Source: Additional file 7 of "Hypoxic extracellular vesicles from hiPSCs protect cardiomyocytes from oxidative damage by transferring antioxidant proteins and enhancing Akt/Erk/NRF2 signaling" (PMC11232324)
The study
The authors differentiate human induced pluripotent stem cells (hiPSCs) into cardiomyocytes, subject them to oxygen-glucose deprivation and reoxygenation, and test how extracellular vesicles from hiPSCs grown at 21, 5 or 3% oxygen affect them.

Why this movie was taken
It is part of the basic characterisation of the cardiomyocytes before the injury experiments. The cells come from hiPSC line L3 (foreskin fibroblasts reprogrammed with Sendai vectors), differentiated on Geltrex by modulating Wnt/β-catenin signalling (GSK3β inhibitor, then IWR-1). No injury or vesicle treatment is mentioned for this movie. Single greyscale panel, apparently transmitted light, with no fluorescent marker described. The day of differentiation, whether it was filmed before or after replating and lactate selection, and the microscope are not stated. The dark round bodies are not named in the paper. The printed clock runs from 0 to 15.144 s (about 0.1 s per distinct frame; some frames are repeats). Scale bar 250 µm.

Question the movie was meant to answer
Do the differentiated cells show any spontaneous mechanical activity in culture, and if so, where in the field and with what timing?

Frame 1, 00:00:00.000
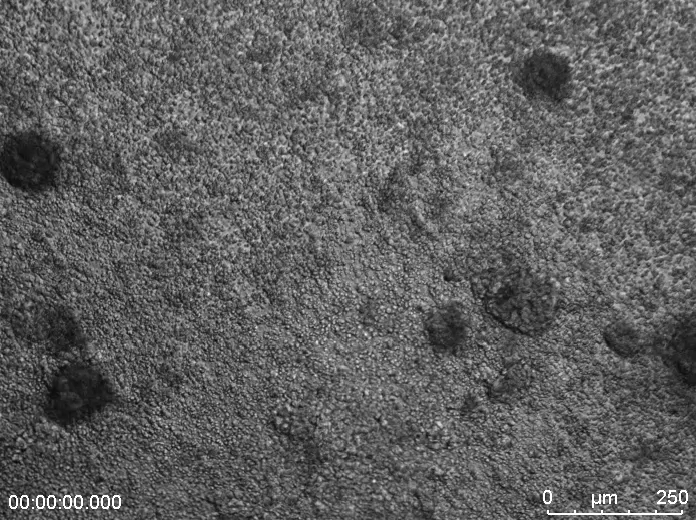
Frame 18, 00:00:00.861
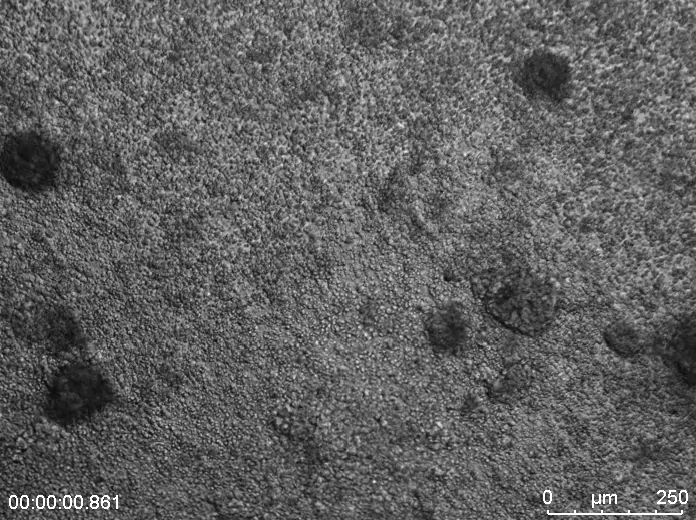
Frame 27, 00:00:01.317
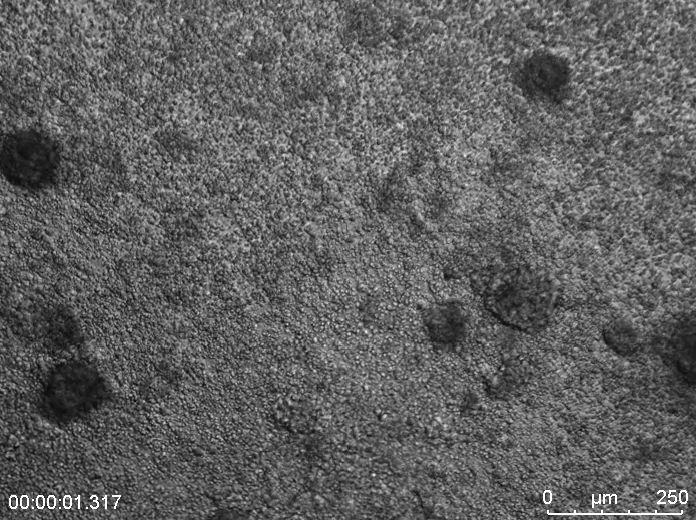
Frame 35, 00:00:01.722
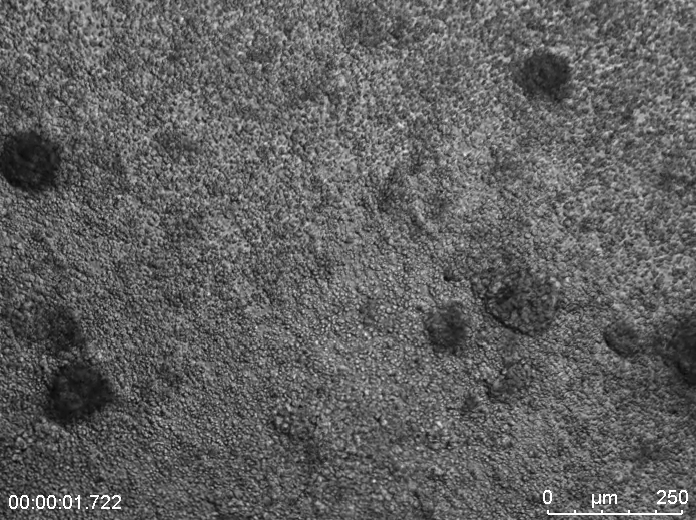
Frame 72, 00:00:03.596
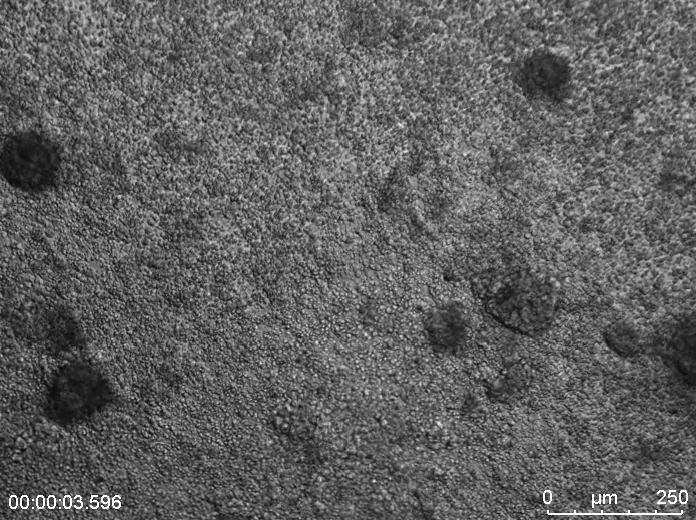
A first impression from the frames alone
Mechanical front crosses the sheet at only about 4-5 mm/s, and distant tissue waits for it. At each beat the upper field starts to move about 0.19 s after the lower border, 0.74 mm away. The kymograph also shows the lower rows bending before the upper ones. This is several-fold slower than electrical conduction reported for related sheets, as cited in the notes. The tissue is continuous, so a purely elastic pull should reach the upper field almost at once. The delay therefore implies either a truly slow activation front with short mechanical reach (strong substrate drag), or stress spreading diffusively through a viscous, overdamped sheet. An oblique front would make the true speed lower still. Slow conduction could point to immature or sparse gap-junction coupling or to winding myocyte paths, which matters for a model later used for ischaemic injury.

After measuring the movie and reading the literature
A slow contraction wave crosses the heart-cell sheet
In one filmed sheet of stem-cell-derived heart cells, motion spread up the field at about 4 mm per second in all eight beats; the tissue was first stretched and much of it (63% of the field) then shortened, probably because contraction itself travels slowly, although its electrical or calcium trigger was not recorded.

What is missing comes first: no voltage, calcium, blebbistatin or connexin data exist, and there is only one movie of one culture. The claim tested is that each beat crosses the field at only 4-5 mm/s.

The observation holds. In 8 of 8 beats, motion begins at the lower border and spreads upward as a curved front, at 3.9-4.3 mm/s per beat. At a 0.2-pixel threshold the delay is 209 ms over 0.77 mm. Plane fits range from 2.7 to 5.1 mm/s across thresholds and give 3.7 mm/s at 0.12 pixel. No frames are duplicated. The delay does not vanish at lower threshold, so that proposed refutation fails.

The interpretation offered slow activation or diffusing stress. Displacement onset cannot choose. It fits distance squared better than distance, but tissue moves when neighbours pull it, before it contracts. Local strain says more. All analysed sites stretch first, median 1.3% in area, and 63% of the field then shortens by over 1%; 37% does not. In one corridor the switch to shortening climbs from 71 to 290 ms, with one late patch. This is less clean than displacement: 18 of 24 beat-corridor fits run upward, 6 have the wrong sign, and peak-stretch time has the wrong sign in 20 of 24. Lower tissue is later displaced the opposite way. A passive sheet driven by its measured edges fits poorly (R2 0.71).

Could the sheet contract nearly at once, with drag making the delay? In a two-dimensional model with measured edges, 4-6 mm/s fits best (R2 0.93), 10 mm/s gives 0.92, simultaneous contraction 0.85 and a reversed wave 0.77. Bounded one-dimensional models prefer simultaneous contraction, 0.95 against 0.86-0.90, with implausible strains. That rival is weakened, not removed. I put slow active propagation at about 65%.

The paper says only that the cells contract; Fig. 5 and Fig. S7 show no spread or connexin. The nearest opened result is a 1.4 cm/s voltage wave in one hiPSC chip. Day-18 hESC monolayers conduct at 35 mm/s, embryonic chick outflow tract at 0.5-1.3 cm/s. Contraction mapping from plain video is also known. What remains new is an unusually slow contraction front in one culture. Weak coupling, low excitability, sparse myocytes, a cool stage or graded excitation-contraction delay are all untested causes. Voltage mapping with motion tracking, with and without blebbistatin, would decide.

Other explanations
1. NEAR-SIMULTANEOUS CONTRACTION WITH STRONG DRAG (about 20%). For: best of the bounded 1-D fits; inconsistent peak-stretch times. Against: worse in 2-D with measured edges (0.846 bounded, 0.899 with absurd strain).
2. FAST ELECTRICAL FRONT, GRADED EXCITATION-CONTRACTION DELAY (about 8%). For: PMC7511828 reports contraction order differing from electrical order. Against: it would need an ordered delay gradient of about 0.2 s across 0.77 mm. Untested. In this case the contraction front is slow but conduction is not.
3. STRESS DIFFUSION THROUGH A PASSIVE SHEET (about 5%). For: displacement onset fits distance squared better (cost 446 against 712; MAD 10 against 14 ms). Against: shortening below rest in 63% of the field, displacement reversal, poor fits (2-D R2 0.71; 1-D 0.40-0.43). The linear-or-quadratic test is not decisive, because elastic pre-stretch can itself bend the displacement curve (inference); strain-switch fits did not favour the quadratic but were noisy.
4. THRESHOLD, DUPLICATE-FRAME OR COMPRESSION ARTEFACT (about 2%). Against: delay kept from 0.12 px to 50% of peak, no duplicate frames, 8 of 8 beats.

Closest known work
NEAREST: PMC13628578 (opened in passages): hiPSC-CM chips with a voltage wave at 1.4 cm/s in one chip and >10 cm/s in another. Same: slow travelling wave in hiPSC-CMs. Differs: electrical recording, at least about twice as fast as here.
PMC7511828 (opened): motion vectors plus field potentials in hiPSC-CM sheets; paced contraction waves, multi-site spontaneous onset, passive stretch suggested. Same: label-free contraction waves. Differs: no mm/s front in passages read.
PMC5339708 (opened): hESC-CM monolayers 35 mm/s at day 18, up to 120 at day 28.
PMC5715694 (opened): review, embryonic chick outflow tract 0.5-1.3 cm/s, early ventricle from 0.9 cm/s; close to the present range.
PMC11345265 (opened): contraction activation maps from dye-free video, 100 mm/s, neonatal rat.
PMC7210299 (opened): clusters and poor paths slow conduction in replated hiPSC-CMs.
PMC4585316 (opened): mouse stem-cell myocytes 5.5 cm/s, limited by coupling and excitability.
LEFT AS NEW: only an unusually low contraction-front speed with measured pre-stretch, in one culture.

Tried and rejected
First tracking lost large motions; warm-started tracking accumulated errors at the left edge, so per-beat references were used and edges excluded. Maximum shortening rate (r2 0.02), pixelwise strain onset (MAD 34-64 ms), minimum-strain time (MAD 90 ms) and peak-stretch time (wrong sign in 20 of 24) gave no usable front. Linear-or-quadratic test run, judged non-decisive. 1-D models not accepted as decisive because outside forces were unconstrained, although they favour the simultaneous rival when bounded. First 2-D run hit the time limit after three models; repeated with bounded stress. Two early scripts failed or read a file not yet complete, without effect on results.

